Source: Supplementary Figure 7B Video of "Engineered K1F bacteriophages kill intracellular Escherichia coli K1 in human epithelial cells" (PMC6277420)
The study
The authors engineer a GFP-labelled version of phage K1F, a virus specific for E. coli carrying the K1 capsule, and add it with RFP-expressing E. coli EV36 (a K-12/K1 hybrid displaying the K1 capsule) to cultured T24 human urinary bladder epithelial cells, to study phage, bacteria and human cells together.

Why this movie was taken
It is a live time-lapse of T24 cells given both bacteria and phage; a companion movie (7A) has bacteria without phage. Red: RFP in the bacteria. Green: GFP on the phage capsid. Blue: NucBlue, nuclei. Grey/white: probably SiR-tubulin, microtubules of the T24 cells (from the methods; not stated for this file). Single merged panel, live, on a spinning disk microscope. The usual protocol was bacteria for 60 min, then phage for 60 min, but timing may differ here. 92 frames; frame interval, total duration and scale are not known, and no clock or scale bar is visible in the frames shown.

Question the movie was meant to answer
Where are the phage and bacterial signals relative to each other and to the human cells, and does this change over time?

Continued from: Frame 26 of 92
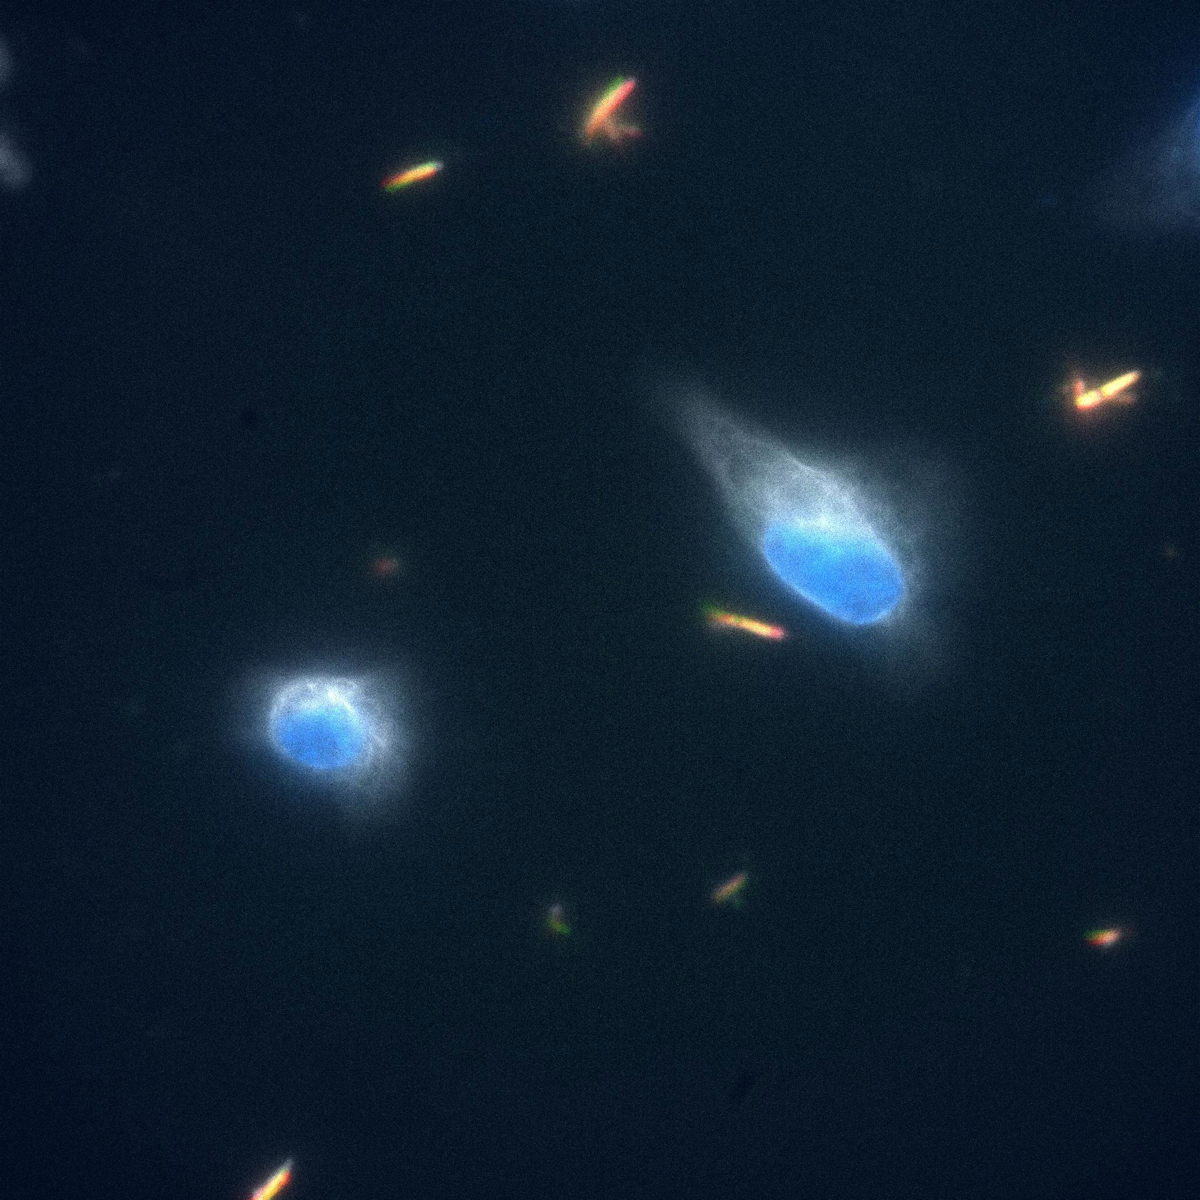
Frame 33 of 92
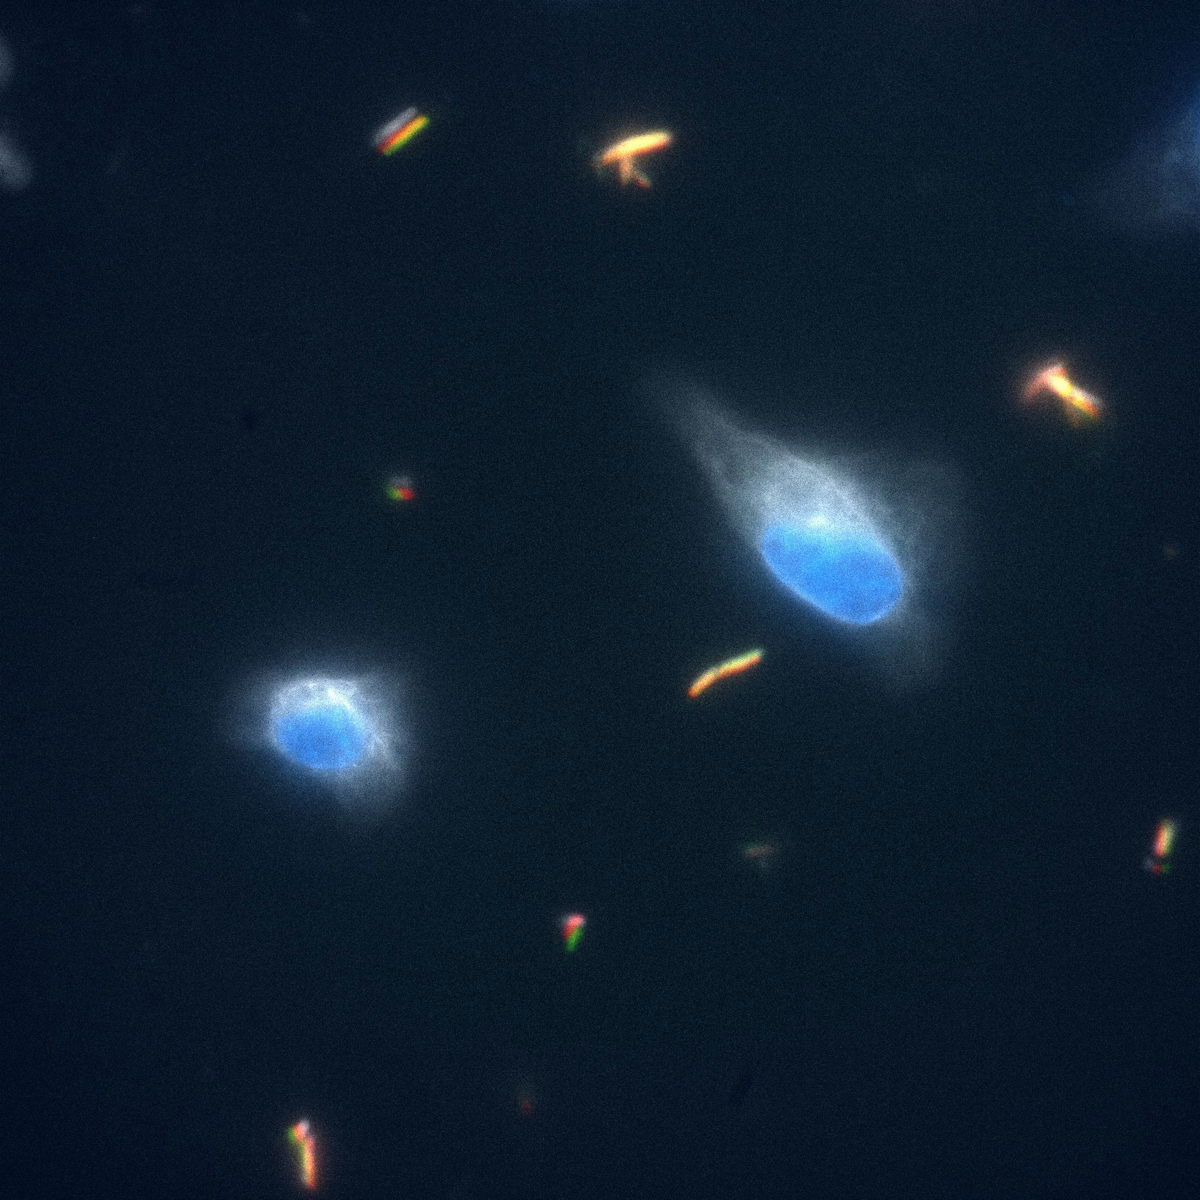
The bacteria remain unattached, and the rod beneath the elongated T24 cell now weakens the earlier idea of a lasting tether. Through frame 29 one end stays just off the nuclear flank, almost touching it, while the rod swings; it then blurs as it leaves the focal plane and sharpens farther away by frame 33 with both signals intact. Brief contact with the cell's thin edge is possible, but the rod was free to leave. It is now bent near its middle, close to the earlier faint gap, which favours two cells still joined at a division site, although a single curved cell is possible.

The clump on that T24 cell's other side turns as a unit, still trailing its faint thread, as does the branched cluster above, so their members hold together through repeated rotation. Several single rods drift one way while the branched cluster drifts the other, which argues against one uniform flow.

Phage-channel signal stays with the bacteria, though the upper-left rod's displaced parallel copies still prevent fine localisation. The lower-right rod dims and returns, as expected from focus changes. There is no visible lysis or uptake, and T24 nuclei and microtubules show no clear response.

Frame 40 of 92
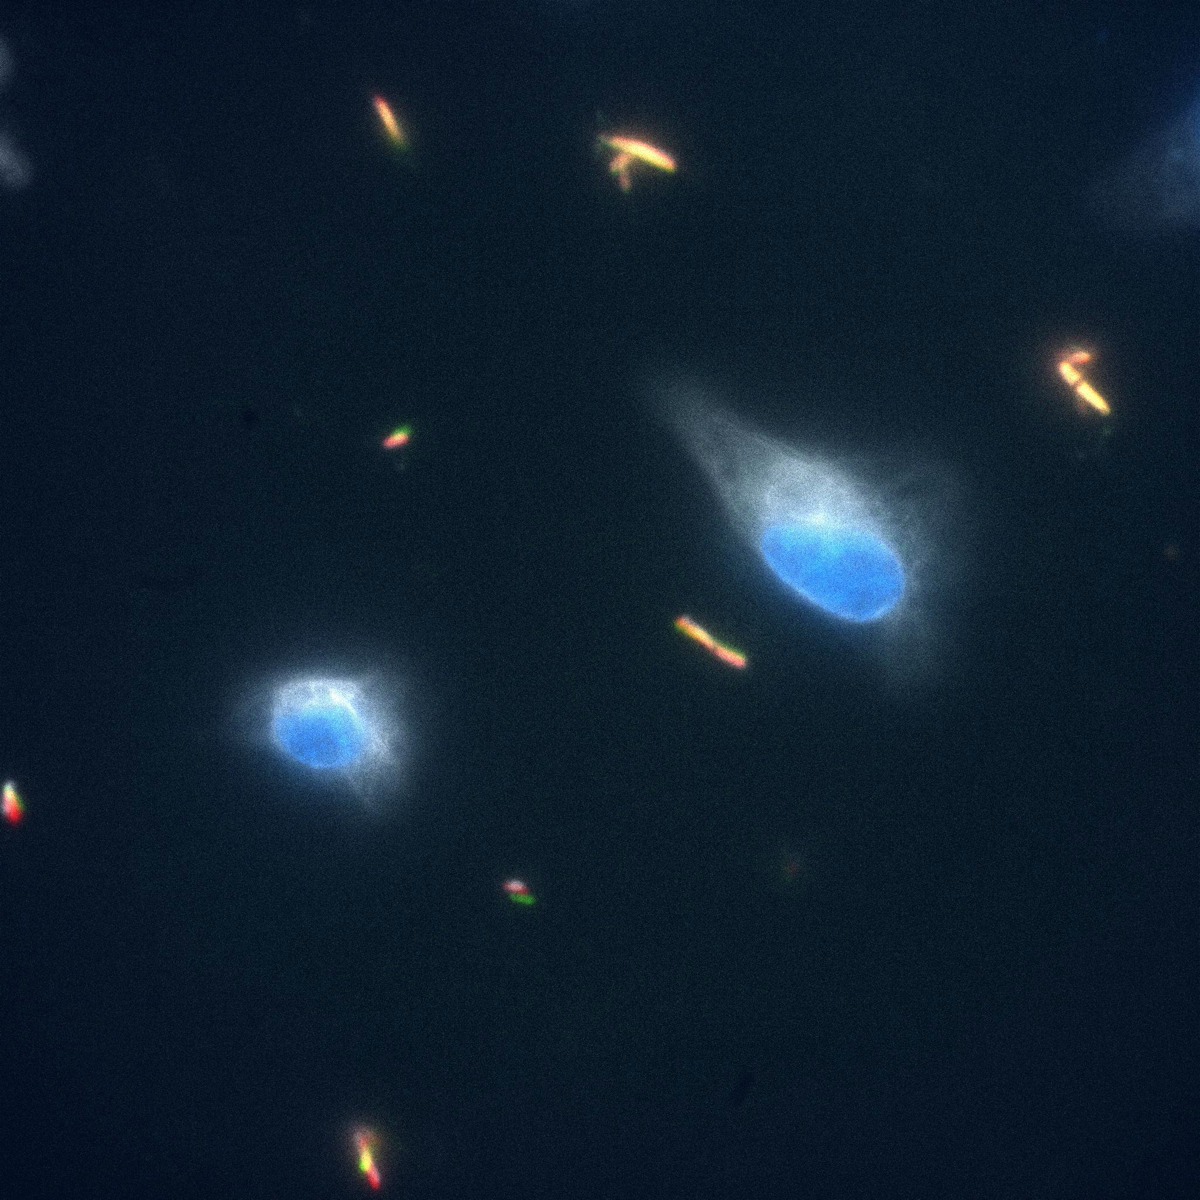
The bacteria are still tumbling freely, and the rod beneath the elongated T24 cell now looks more clearly like two joined cells. It turns through more than a right angle while its bend straightens, then shows a narrow gap at mid-length. A changing bend at that point favours a flexible division site over one rigid curved cell, though tilting could alter the apparent bend. It remains beside the T24 cell, without stable attachment or visible uptake.

In the clump on that cell's other side, the third bacterium shrinks to a bright, nearly end-on spot and then lies side-on again, while the pair turns much less. It is therefore probably hinged loosely to its neighbours by adhesion or incomplete separation.

The upper-left rod's parallel copies merge again as it reorients, supporting motion between exposures rather than phage detachment. The lower-right rod drifts out of view, so its disappearance is not lysis; another bacterium enters from the opposite side. No bursting is visible, and T24 nuclei and microtubules show no clear response.

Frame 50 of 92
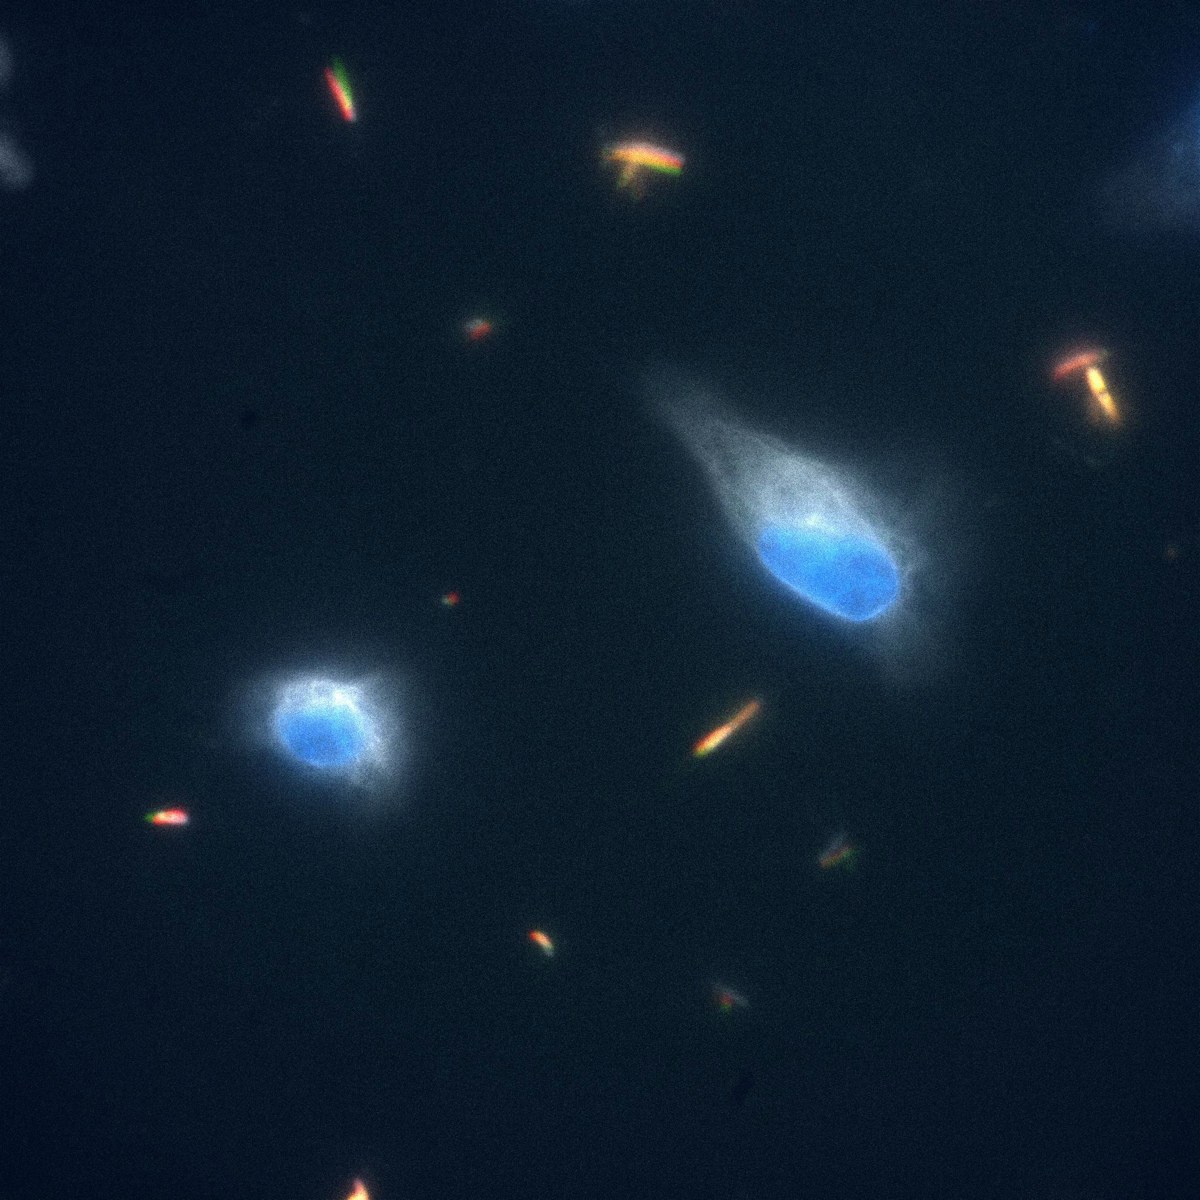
The bacteria stay loose in the medium, and their movement in and out of focus still explains every fading seen here. The joined cells beneath the elongated T24 cell keep swinging, blur almost away, then return whole with RFP and capsid-channel signal, farther from the nucleus. Approaching a T24 cell therefore has not led to lasting attachment or uptake. The small rod below the compact cell likewise fades and returns, while two dim bacteria below the elongated cell emerge from the background, probably rising toward the focal plane.

In the clump, the third bacterium swings out across one end of the pair, forming a T while still meeting it there. This supports a loose end-to-end hinge. The upper-left rod's RFP and GFP overlap, then splay into a V, as expected if it rotated between exposures rather than shed phage.

The bacterium that entered earlier drifts toward the compact cell, then lingers short of it. Microtubules and nuclei stay intact; any slight shift of the elongated cell's nucleus is too small to call migration.

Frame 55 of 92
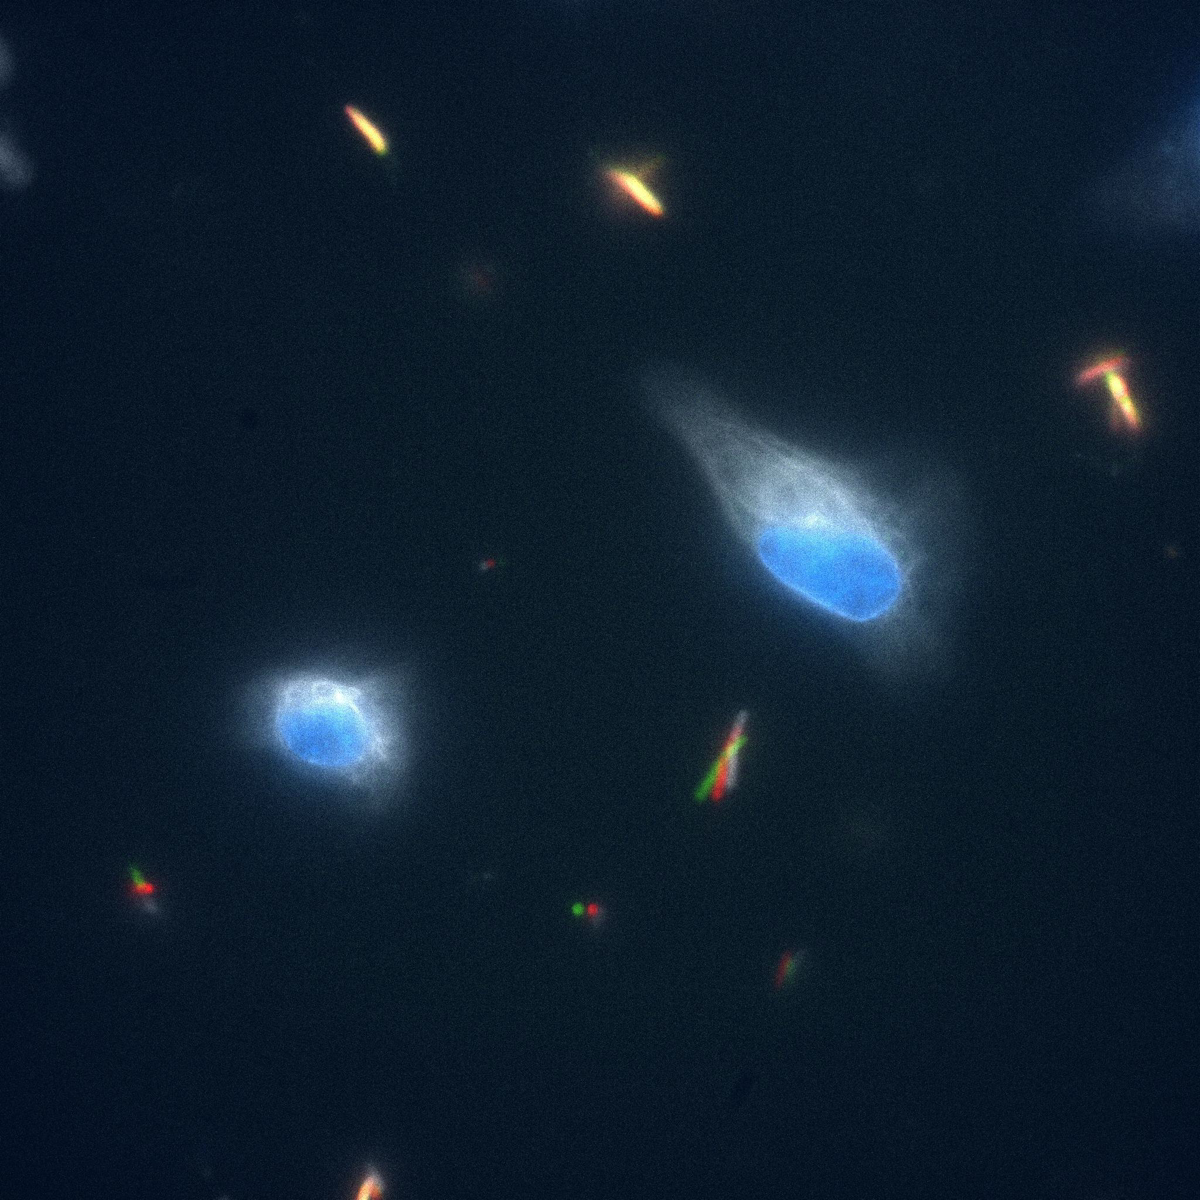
The bacteria remain unattached, and the clump beside the elongated T24 cell now hints that they differ in phage load. Its pair carries strong GFP with RFP, while the hinged third bacterium stays RFP-rich with much weaker GFP. A fixed RFP bleed-through should give both a similar ratio, so the pair probably carries more capsid, though focus and display saturation limit this comparison.

The joined cells beneath that T24 cell bend and straighten again, then give three rod images fanned from near one end, as expected if they pivoted between exposures. A small bacterium below the compact cell tips end-on, leaving separate GFP and RFP spots. These overlapped just before, so this is probably one moving bacterium, not a released phage beside it. The branched cluster rolls until its side branch appears on the opposite flank.

The bacterium that lingered near the compact cell drifts away, so it had not attached. No lysis or uptake is visible, and the T24 cells are unchanged.

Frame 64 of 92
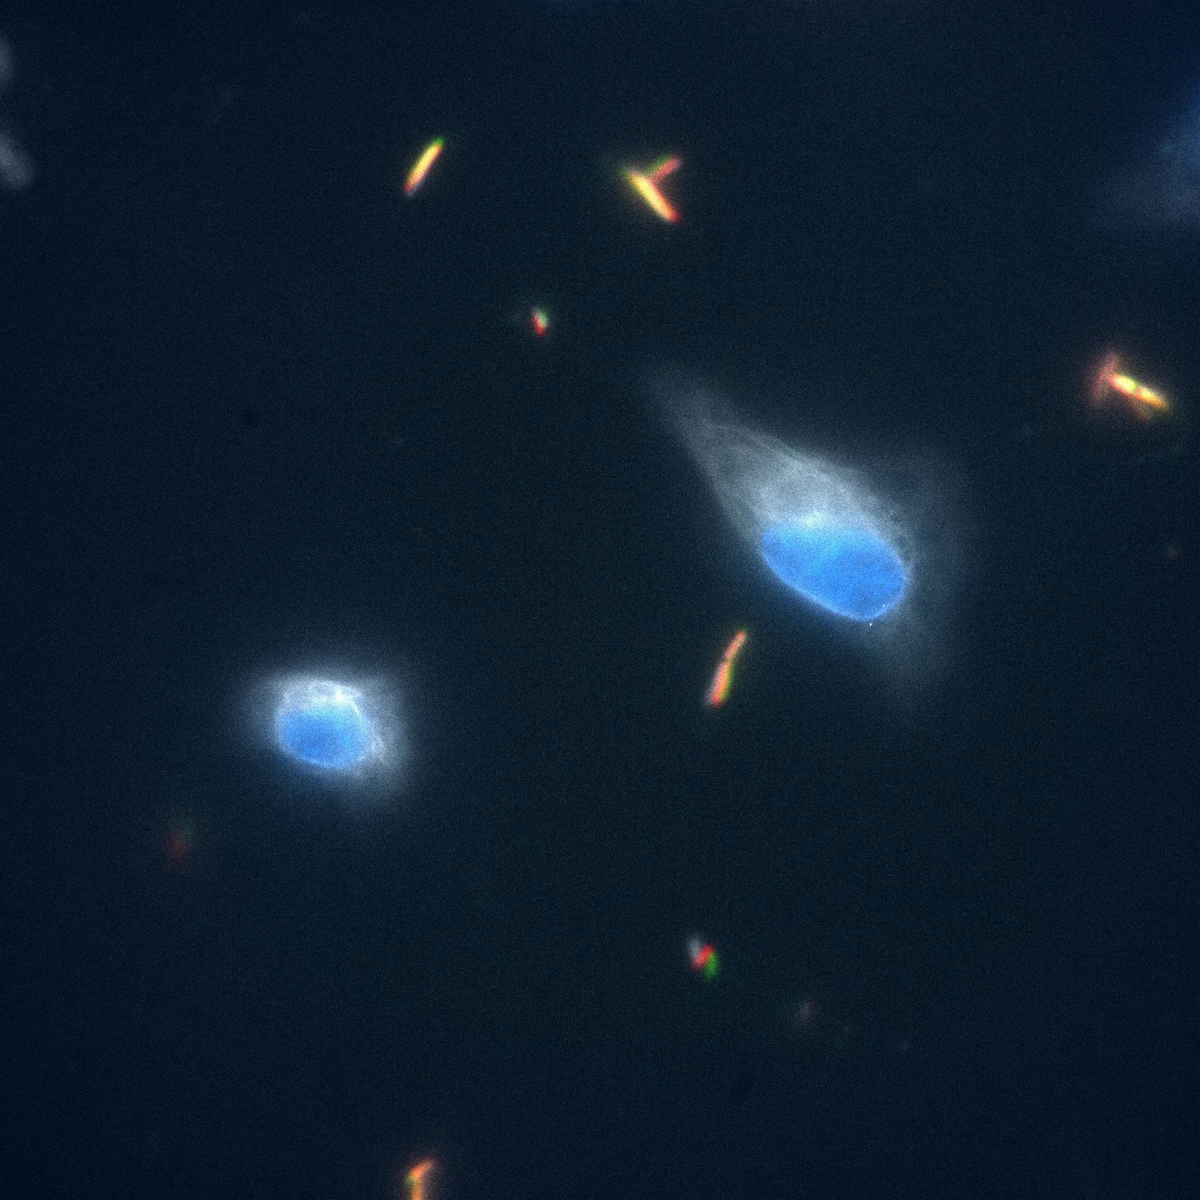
The bacteria still tumble freely, and the joined cells beneath the elongated T24 cell now make another approach. They bend and straighten as they swing, then turn one end toward the T24 cell and move closer to its nuclear flank, with their mid-length gap clear. They do not visibly touch or enter it, and given their earlier retreats this is probably chance diffusion.

In the clump, the third bacterium almost vanishes and returns blurred at the same end of the pair, so the link persists. It again looks RFP-rich beside the GFP-bright pair, modestly supporting a lower capsid load, though blur weakens the comparison. A dim bacterium near the elongated cell's process sharpens with both signals, while others fade gradually, as focus changes predict; no burst is visible.

The elongated cell itself is moving: its thin, tubulin-labelled margin spreads by about a fifth beyond the nucleus, at the end opposite the process, and the nucleus creeps slightly the same way while the compact cell's nucleus stays put. That hints at ordinary crawling or edge remodelling rather than stage drift; no bacterium is visible at that edge to provoke it. The nucleus remains smooth.

